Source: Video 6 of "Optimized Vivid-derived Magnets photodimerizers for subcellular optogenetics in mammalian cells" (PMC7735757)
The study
The authors engineer eMags, a pair of small proteins (eMagA and eMagB) designed to bind each other under blue light, and test them in living mammalian cells by attaching them to proteins and organelles.

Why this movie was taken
It is part of a set testing the pair with each half anchored to a different organelle. A live COS7 cell expresses ER-mCherry-eMagA (shown green, marks the endoplasmic reticulum) and Lys-eMagB-iRFP (shown magenta, marks lysosomes); overlap of the two colours appears white. Both are false colours. The experiment has periods before, during and after blue-light irradiation, which lasts about 1 min; the text does not give the clock time at which the light goes on. Single panel, spinning-disk confocal, 37°C. The printed clock runs from 0 to 242 s; the frame interval is not stated, but the number of distinct frames suggests about 2 s. Scale bar 2 µm.

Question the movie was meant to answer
Does blue light change the spatial relationship between the ER and lysosomes, and if so, how, when and for how long?

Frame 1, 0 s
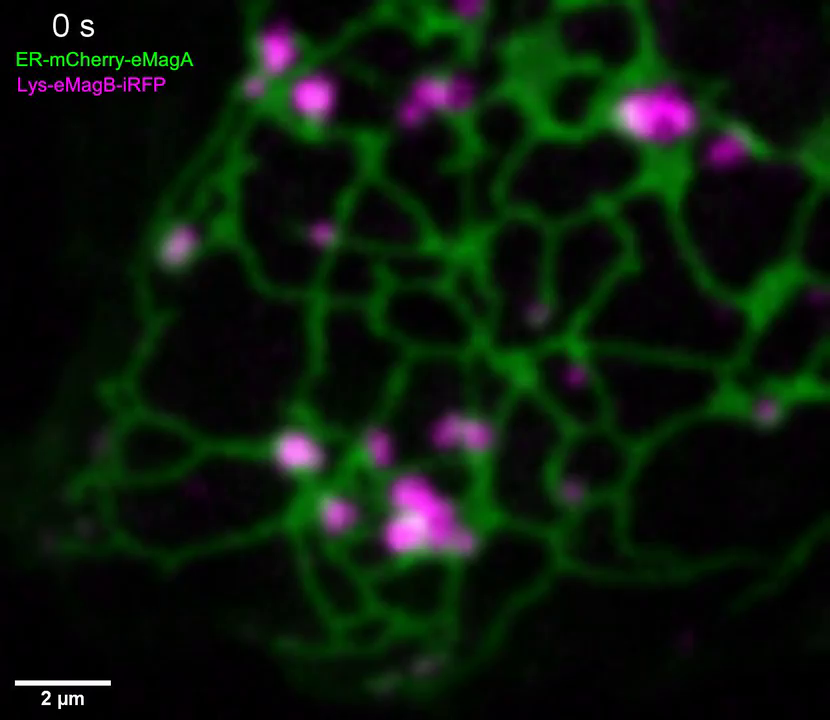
In this thin outer region of a COS7 cell, the endoplasmic reticulum (ER) forms a network of tubules joined at three-way junctions, with small flattened patches at some nodes. Lysosomes, from small puncta to a clump over a micron across, sit along tubules and at junctions. In mammalian cells generally, motors move lysosomes along microtubules while ER tubules grow, slide and fuse. Native tethers hold the two membranes within tens of nanometres at contact sites, where lipids and calcium are exchanged, without fusing them.

The experiment adds a switchable tether. eMagA is on the ER and eMagB on lysosomes, so blue light should make them bind across any gap they can span, and darkness should let them part.

The cell looks unstimulated here: ER-mCherry-eMagA spreads along the tubules and most lysosomes lack a continuous ER rim. Yet several lysosomes, including part of the large clump, already carry mCherry signal. That could reflect native contacts, ER lying above or below within the optical resolution, some binding in the dark, or mCherry inside lysosomes, since it survives acid after ER turnover. Light-driven tethering must therefore appear as a gain over this baseline, ideally as ER-mCherry-eMagA gathering around lysosomes.

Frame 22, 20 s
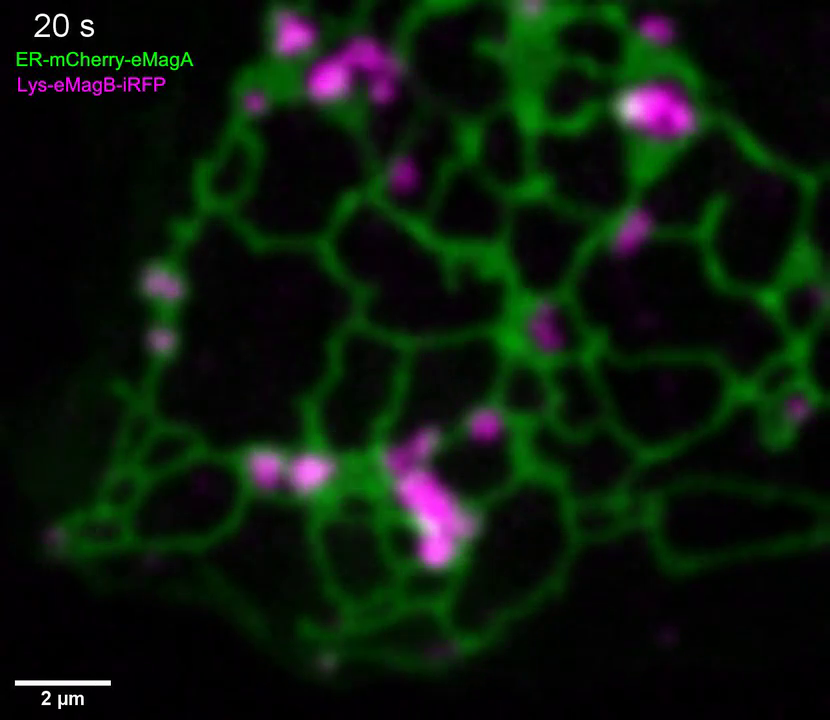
The ER and lysosomes are both remodelling quickly but without a new sustained attachment, which fits cytoskeletal traffic in the absence of strong tethering. In the middle of the network, ER tubules show free ends from about 4 to 14 s, and small polygons give way to larger ones, probably through tubule sliding, retraction and fusion.

Lysosomes move individually. One leaves the neighbourhood of the large upper cluster and travels a net distance of nearly 3 µm, with a fast step of roughly 0.3 µm/s after 10 s, consistent with motor transport on microtubules. Two touching lysosomes above the lower cluster separate by 14 s, and one moves toward that cluster. Others come together at a central ER node, but meeting at a node does not require eMag binding.

Lysosomes gain no continuous ER-mCherry-eMagA rim, and several stay almost free of overlap. Any light-driven effect must therefore stand out against this constant movement.

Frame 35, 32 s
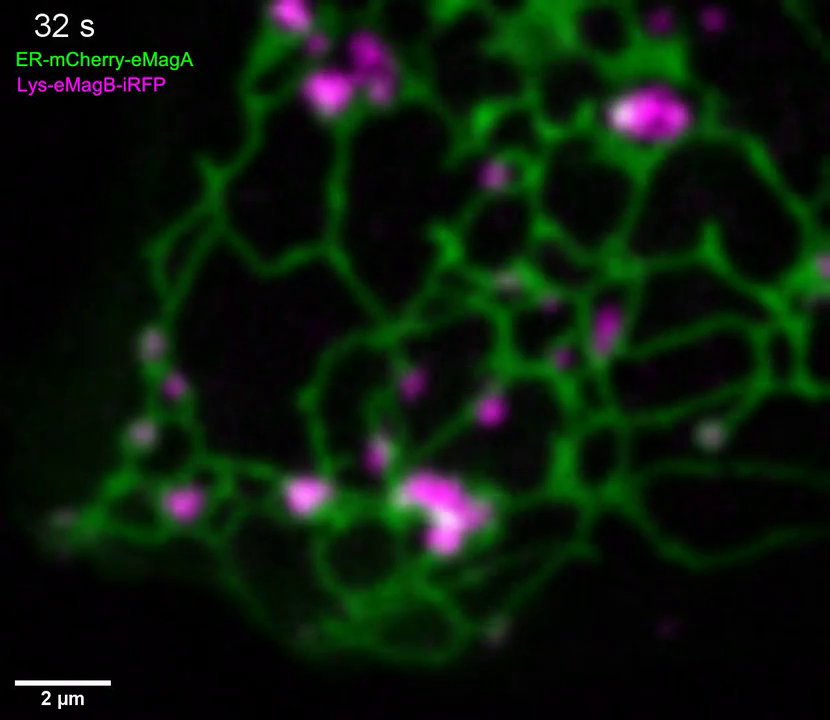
The ER-lysosome system still looks untethered: lysosomes keep separating from one another and contacts with the ER come and go. The group at the central node breaks up from 22 s into separately moving puncta. A pair leaves the lower cluster by 26 s and then parts. To the left of that cluster, one of two neighbouring lysosomes moves away, covering nearly 1 µm between 30 and 32 s, a speed that fits motor-driven transport.

Some contacts do move with a lysosome. One carries a crescent of ER-mCherry-eMagA from about 24 to 28 s, then largely loses it; another, near the right side of the network, sits at the tip of an ER tubule that still reaches it at 32 s after it has moved. In other cells, moving lysosomes can pull ER tubules along, so native contacts could explain both.

The lower cluster bends and shows some ER signal at its edges at 32 s, but one frame cannot establish a lasting gain. Most lysosomes remain without a continuous rim.

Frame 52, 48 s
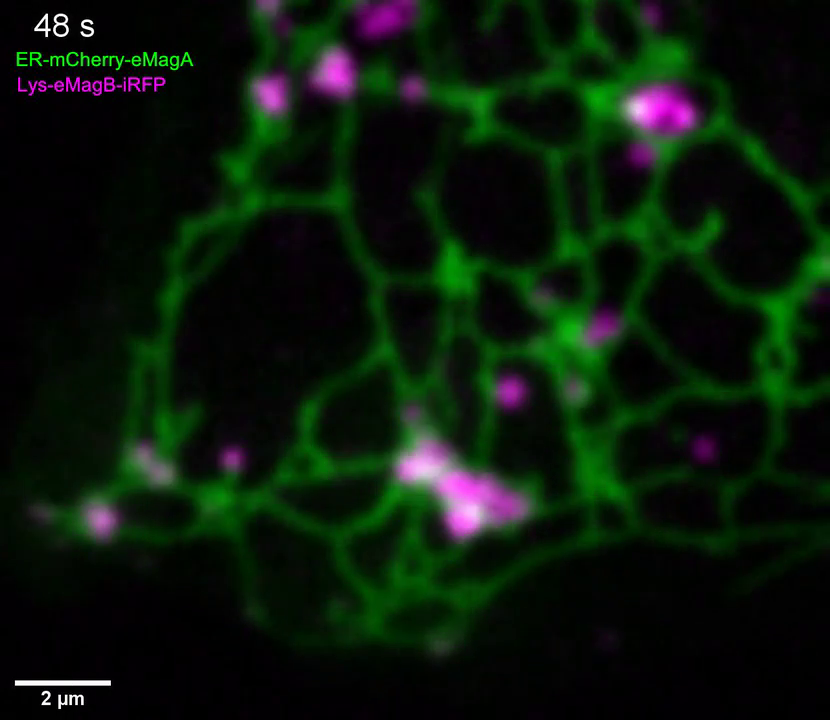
The ER-lysosome system shows its most persistent local contact so far, but no cell-wide capture. A lysosome lying left of the lower cluster moves toward it after 34 s. It meets an ER-rich patch and a small lysosome already carrying ER signal by about 38-40 s, and stays joined to the cluster through 48 s with strong mCherry overlap. This could be early eMag tethering, but ER caught between crowded lysosomes, or signal brought by the smaller one, would look similar.

Elsewhere binding looks weak. The lysosome that sat at an ER tubule tip on the right has probably lost that contact: by 38 s a punctum there lies in an ER-free gap. Another lysosome travels about 3 µm in 16 s to the large upper-right clump, while the upper-left group spreads apart. The central ER polygons condense into a dense patch by 42-44 s, then open again by 48 s, with nearby lysosomes still lacking rims, so this is probably ordinary ER remodelling.

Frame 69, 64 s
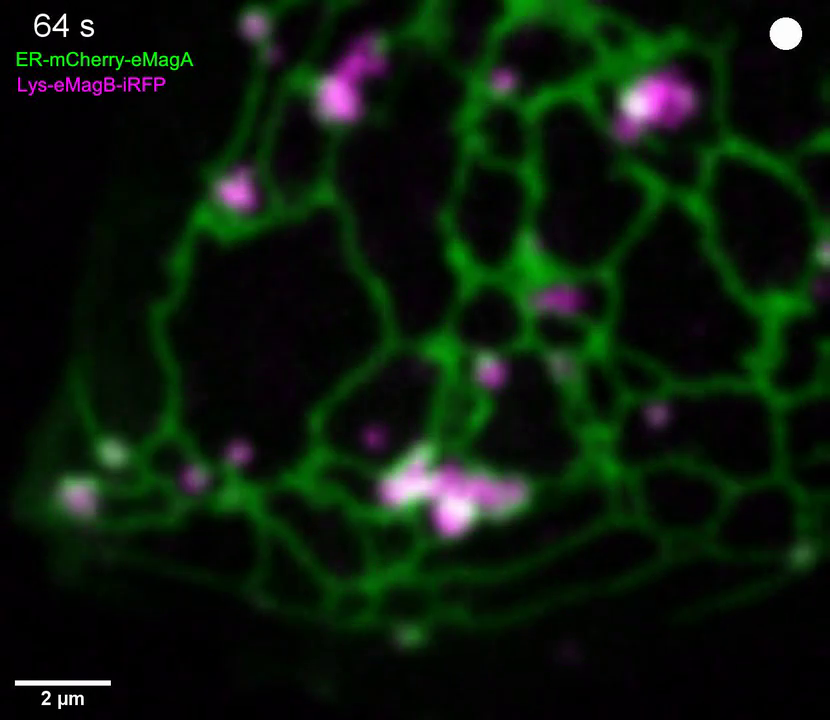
Blue light has reached the cell, and lysosomes all over the field gain ER at once: the light marker, absent through 62 s, is on at 64 s, and in that 2 s step mCherry over lysosomes jumps from about 1.3 to 1.7 times the tubule level after staying near 1.3 since about 40 s. The network's own brightness is unchanged, so ER-mCherry-eMagA is probably binding eMagB wherever membranes already lie close, and zippering outward from existing contacts.

The lower cluster gains ER along its edges, and the upper-right clump and left-edge lysosomes gain too, which chance encounters at separate sites would not do together. A lysosome in the central polygon, nearly free of ER through 60 s, has shifted about 0.5 µm by 64 s and carries a cap of ER-mCherry-eMagA where it meets a tubule junction.

Capture is not yet complete: a small lysosome left of the cluster has no rim. Transport continues, with an upper-left lysosome covering about 1 µm after 60 s and stopping on an ER patch.

The lower cluster's overlap at 48 s, which I suggested might be early tethering, preceded the marker and so belongs to the baseline.

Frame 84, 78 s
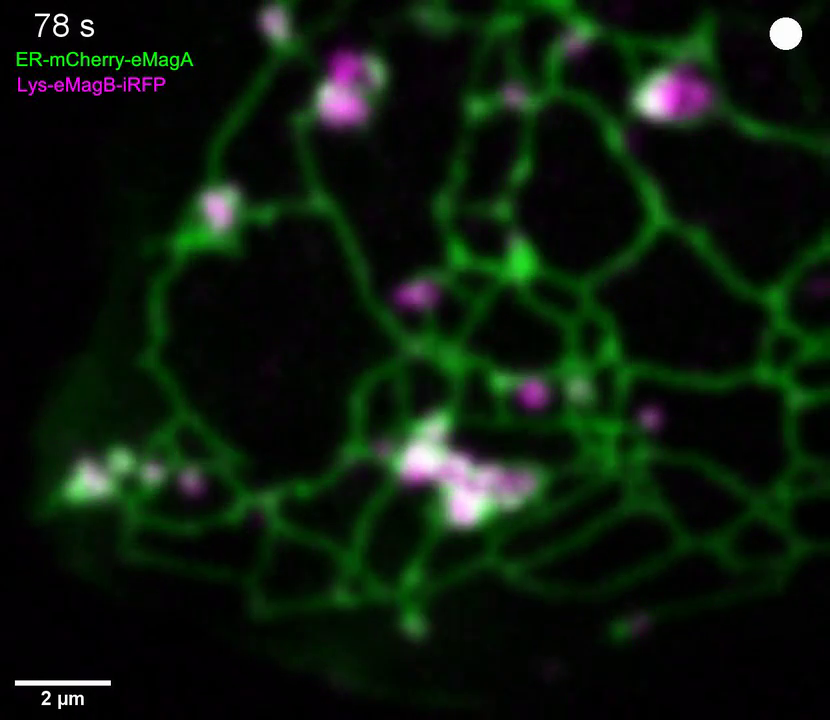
The ER is capturing lysosomes across the whole field within seconds, as expected if eMag pairs form where the two membranes meet and then hold and widen those contacts. Mean mCherry over lysosomes climbs from about 1.7 to 2.2 times the tubule level between 64 and 78 s, while the tubules keep their brightness.

The lower cluster goes from about 2.0 before light to 2.9, as ER spreads along more of its length. The lysosome beside the left ER patch goes from 1.5 at 64 s to about 2.6, and ER closes around nearly its whole edge. The upper-right clump brightens along one side, and at the left cell edge two lysosomes join two already ER-positive ones in a row, all gaining overlap. Crowding could add to single sites but not to all of them at once.

Transport persists: the central-node lysosome travels nearly 3 µm, quickly until about 68-70 s and then slower, ending with an ER tubule at its side. Tether drag could explain the slowing, but so could ordinary motor pauses.

The central-polygon lysosome keeps its ER cap as a knob on one side, and faint mCherry now covers the lysosome itself, about twice its level before light.

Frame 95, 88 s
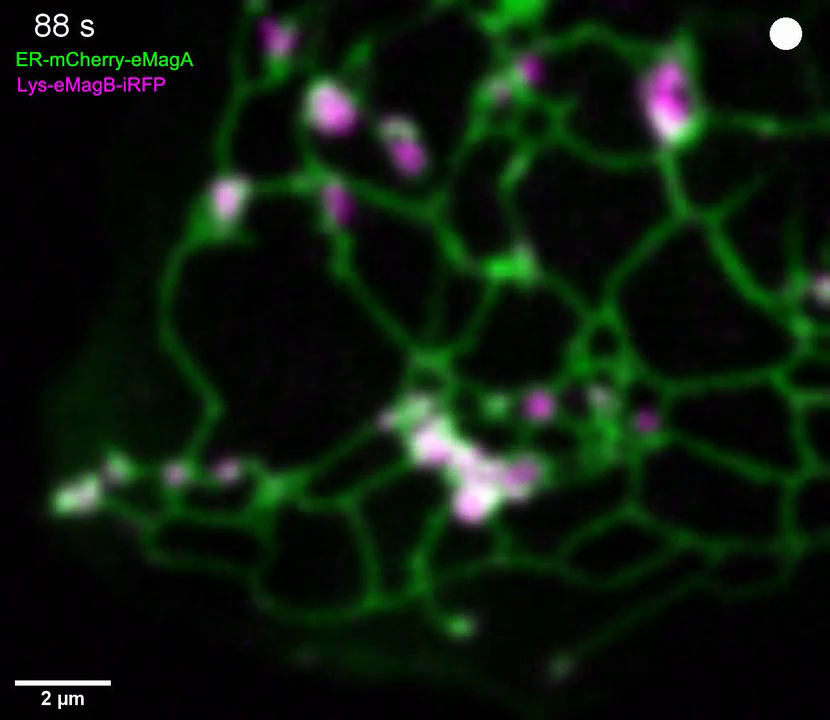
The tether now links movement as well as membrane: ER-lysosome contacts survive while lysosomes travel, as expected if many eMag pairs hold without arresting the motors. The lysosome that slowed beside an ER tubule gains an ER-mCherry-eMagA cap by 80 s, then moves about 2.5 µm in bursts, mainly at 82-84 and 86-88 s. An ER junction forms beside it and shifts along with it, probably partly dragged. Its earlier slowing therefore looks more like a pause than lasting tether drag.

In the upper-left group, a lysosome separates by 88 s with its ER-positive partner still attached. The upper-right clump turns abruptly after 86 s, keeping an ER-rich side that now meets a tubule. The lower cluster retains its strong overlap.

The gain is levelling off: mCherry over lysosomes has reached about 2.3 times the tubule level. The rise so far has a time constant near 7 s, so accessible contacts probably fill within the first 20 s of light. Few lysosomes remain ER-poor. The one in the central polygon has no bright rim, but ER as bright as a tubule now covers it.

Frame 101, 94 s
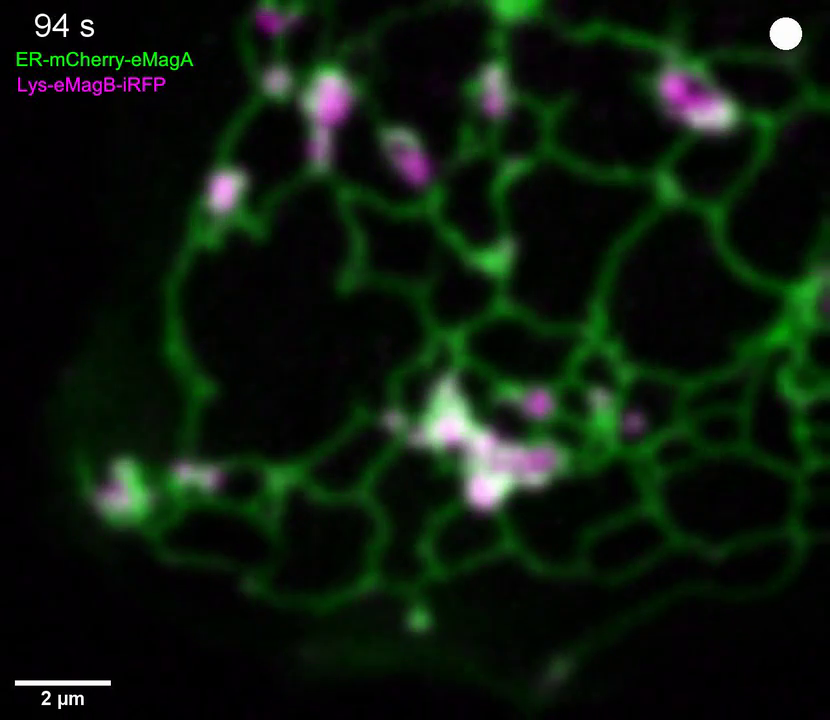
The ER is tightening its hold on lysosomes at contacts it already has, about 30 s into the light, which fits eMag pairs accumulating where the membranes lie close. In the lower cluster, ER-mCherry-eMagA overlap strengthens at the upper end from 90 to 94 s and extends along the right-hand arm. At the left cell edge, the ER-positive pair draws into a compact clump bordered by ER signal by 94 s, while the two lysosomes next in the row close together and overlap more. ER shared between neighbours may hold them together, though motors could have brought them there.

The travelling lysosome at upper left gains ER signal by 90-92 s, then moves about 1 µm to the large lysosome above. A tubule bows up beneath it, probably pulled through the tether.

Even the central-polygon lysosome, dark in the ER channel before light, now carries mCherry over its whole outline at up to about 1.5 times the tubule level. It looks unrimmed because its strong iRFP masks this thin layer. Fewer than a tenth of lysosomes stay ER-poor, against almost half before light, so capture is nearly general but uneven in strength, perhaps following how much eMagB each lysosome carries.

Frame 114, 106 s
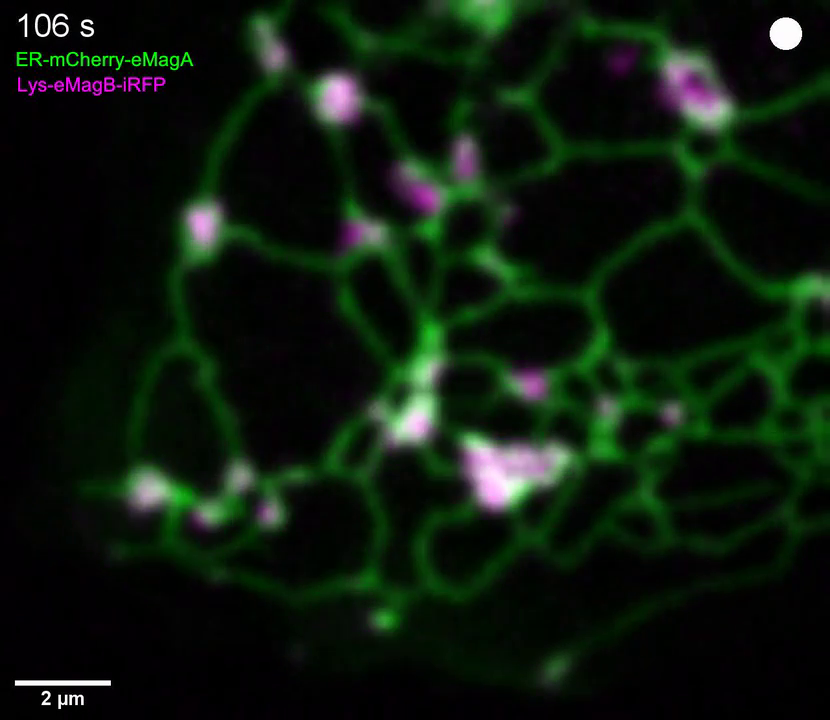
The ER-lysosome bond is now outlasting the bonds between lysosomes, as expected if eMag pairs anchor each lysosome to ER while motors still pull. After staying joined through 102 s, the lower cluster splits by 106 s. Its upper part shifts nearly 1 µm from the rest, and both pieces keep strong ER-mCherry-eMagA overlap. ER tubules from above now converge on the detached piece. The two signals come apart at 104 s and rejoin at 106 s, so this is probably movement between channel exposures, not release.

At the left cell edge the clump stretches into a row by 98 s and separates into ER-linked puncta by 102 s. My idea that shared ER holds those neighbours together therefore looks weak.

The upper-left traveller leaves the large lysosome and reaches a tubule junction, only partly covered by ER. The upper-right clump now has a nearly continuous ER rim, the best sign yet of contacts spreading around a surface. The central-polygon lysosome keeps its thin ER covering. Across the field, overlap holds near its maximum, about 2.3 times the tubule level.

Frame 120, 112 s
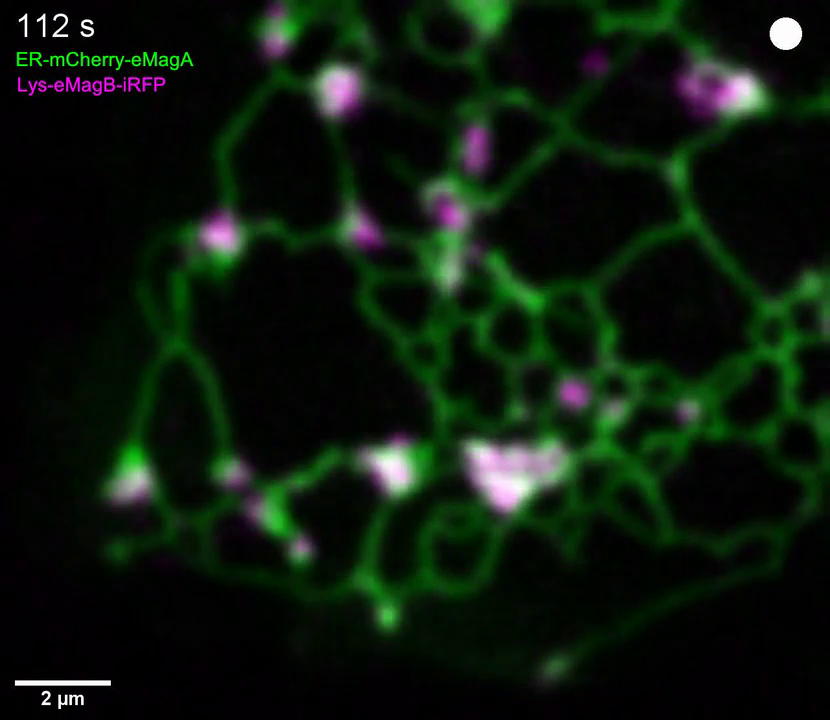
ER-lysosome contacts now survive motor pulls in opposite directions, as expected if many eMag pairs share the load. The piece detached from the lower cluster divides by 108 s. A small ER-positive lysosome travels nearly 2 µm back up the network by 112 s (about 0.4 µm/s), while the larger part shifts about 1 µm downward. Each seems led by ER-mCherry-eMagA at 108 s. Because they move in opposite directions, this again suggests sequential channel exposure, not ER towing or release, and overlap returns by 110 s. Tubules bridge the larger part and the remaining cluster at 108-110 s, so that cluster's ER hold persists as the ER remodels around it.

The upper-right clump turns and by 112 s has ER mainly at one end, so the nearly continuous rim I called the best sign of spreading did not keep its shape. Its total ER load barely changes, at nearly twice the tubule level, so rotation or redistribution explains this better than release. The central-polygon lysosome moves almost 1 µm and has ER over it again by 112 s, after almost none at 110 s, when sequential exposure of a moving object could have separated the signals. Almost every lysosome is now ER-positive after nearly 50 s of light.

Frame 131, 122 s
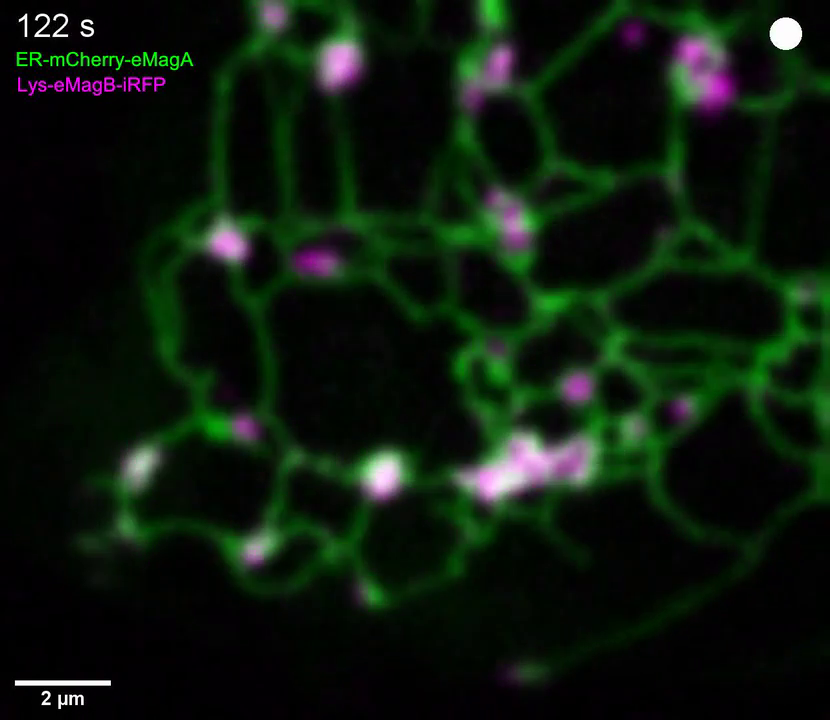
Eye-catching ER remodelling continues around tethered lysosomes, with the light marker on for nearly 60 s and eMag binding still near its maximum. The piece detached from the lower cluster keeps overlap of about 3 times the tubule level as it changes from elongated to rounded, and the left-edge lysosomes also keep theirs. From the ER beside the upper-left lysosome, a tubule with a free end appears by 118 s and lengthens by 120 s; at 122 s a tubule spans the polygon, probably after growth and fusion. The lysosome stays at its base, so it is not pulling the tip.

Binding does not secure every contact. The upper-left traveller slides back along its tubule with ER overlap, then largely loses it at 120-122 s, and a small lysosome at the right also loses overlap, so some contacts probably have too few eMag pairs to last. The central-polygon lysosome keeps its thin ER covering.

After 120 s, the lower cluster stretches, the upper-right clump turns and many tubules shift at once. The ER changes as much in this step as it usually does in about 6 s, so the recording probably skips time here and these speeds would be overestimated.

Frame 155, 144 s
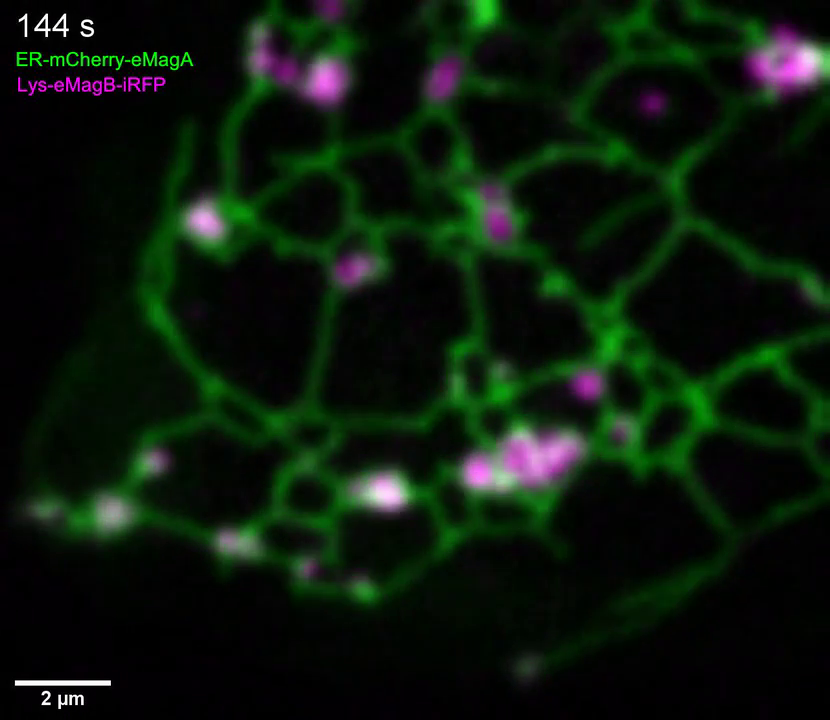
The eMag tether is letting go across the cell: the light marker is gone by 124 s, and mCherry over lysosomes falls steadily from about 2.1 to 1.75 times the tubule level by 144 s, as expected if pairs that part in the dark are no longer replaced. In the lower cluster, the nearly continuous ER-mCherry-eMagA overlap thins, leaving lysosome-rich bodies with ER mostly in the gaps by 144 s. Turning or defocus could contribute there, but not to the parallel loss elsewhere. The central-polygon lysosome loses most of its thin ER covering by 136 s, the clearest reversal in a single lysosome, and about a quarter of lysosomes are ER-poor again.

Release is uneven. The detached piece drops only from 2.8 to 2.6, and left-edge lysosomes, which line up as a rod at 132 s and part by 136 s, keep most of theirs. Sites with more eMag pairs, or with native contacts or trapped ER, should lose overlap last.

A small lysosome with little ER appears beside the lower cluster by 124 s, possibly shed from it, and travels about 3 µm, at roughly 0.4 µm/s between 132 and 136 s. Such runs also occurred under light, so they do not prove release.

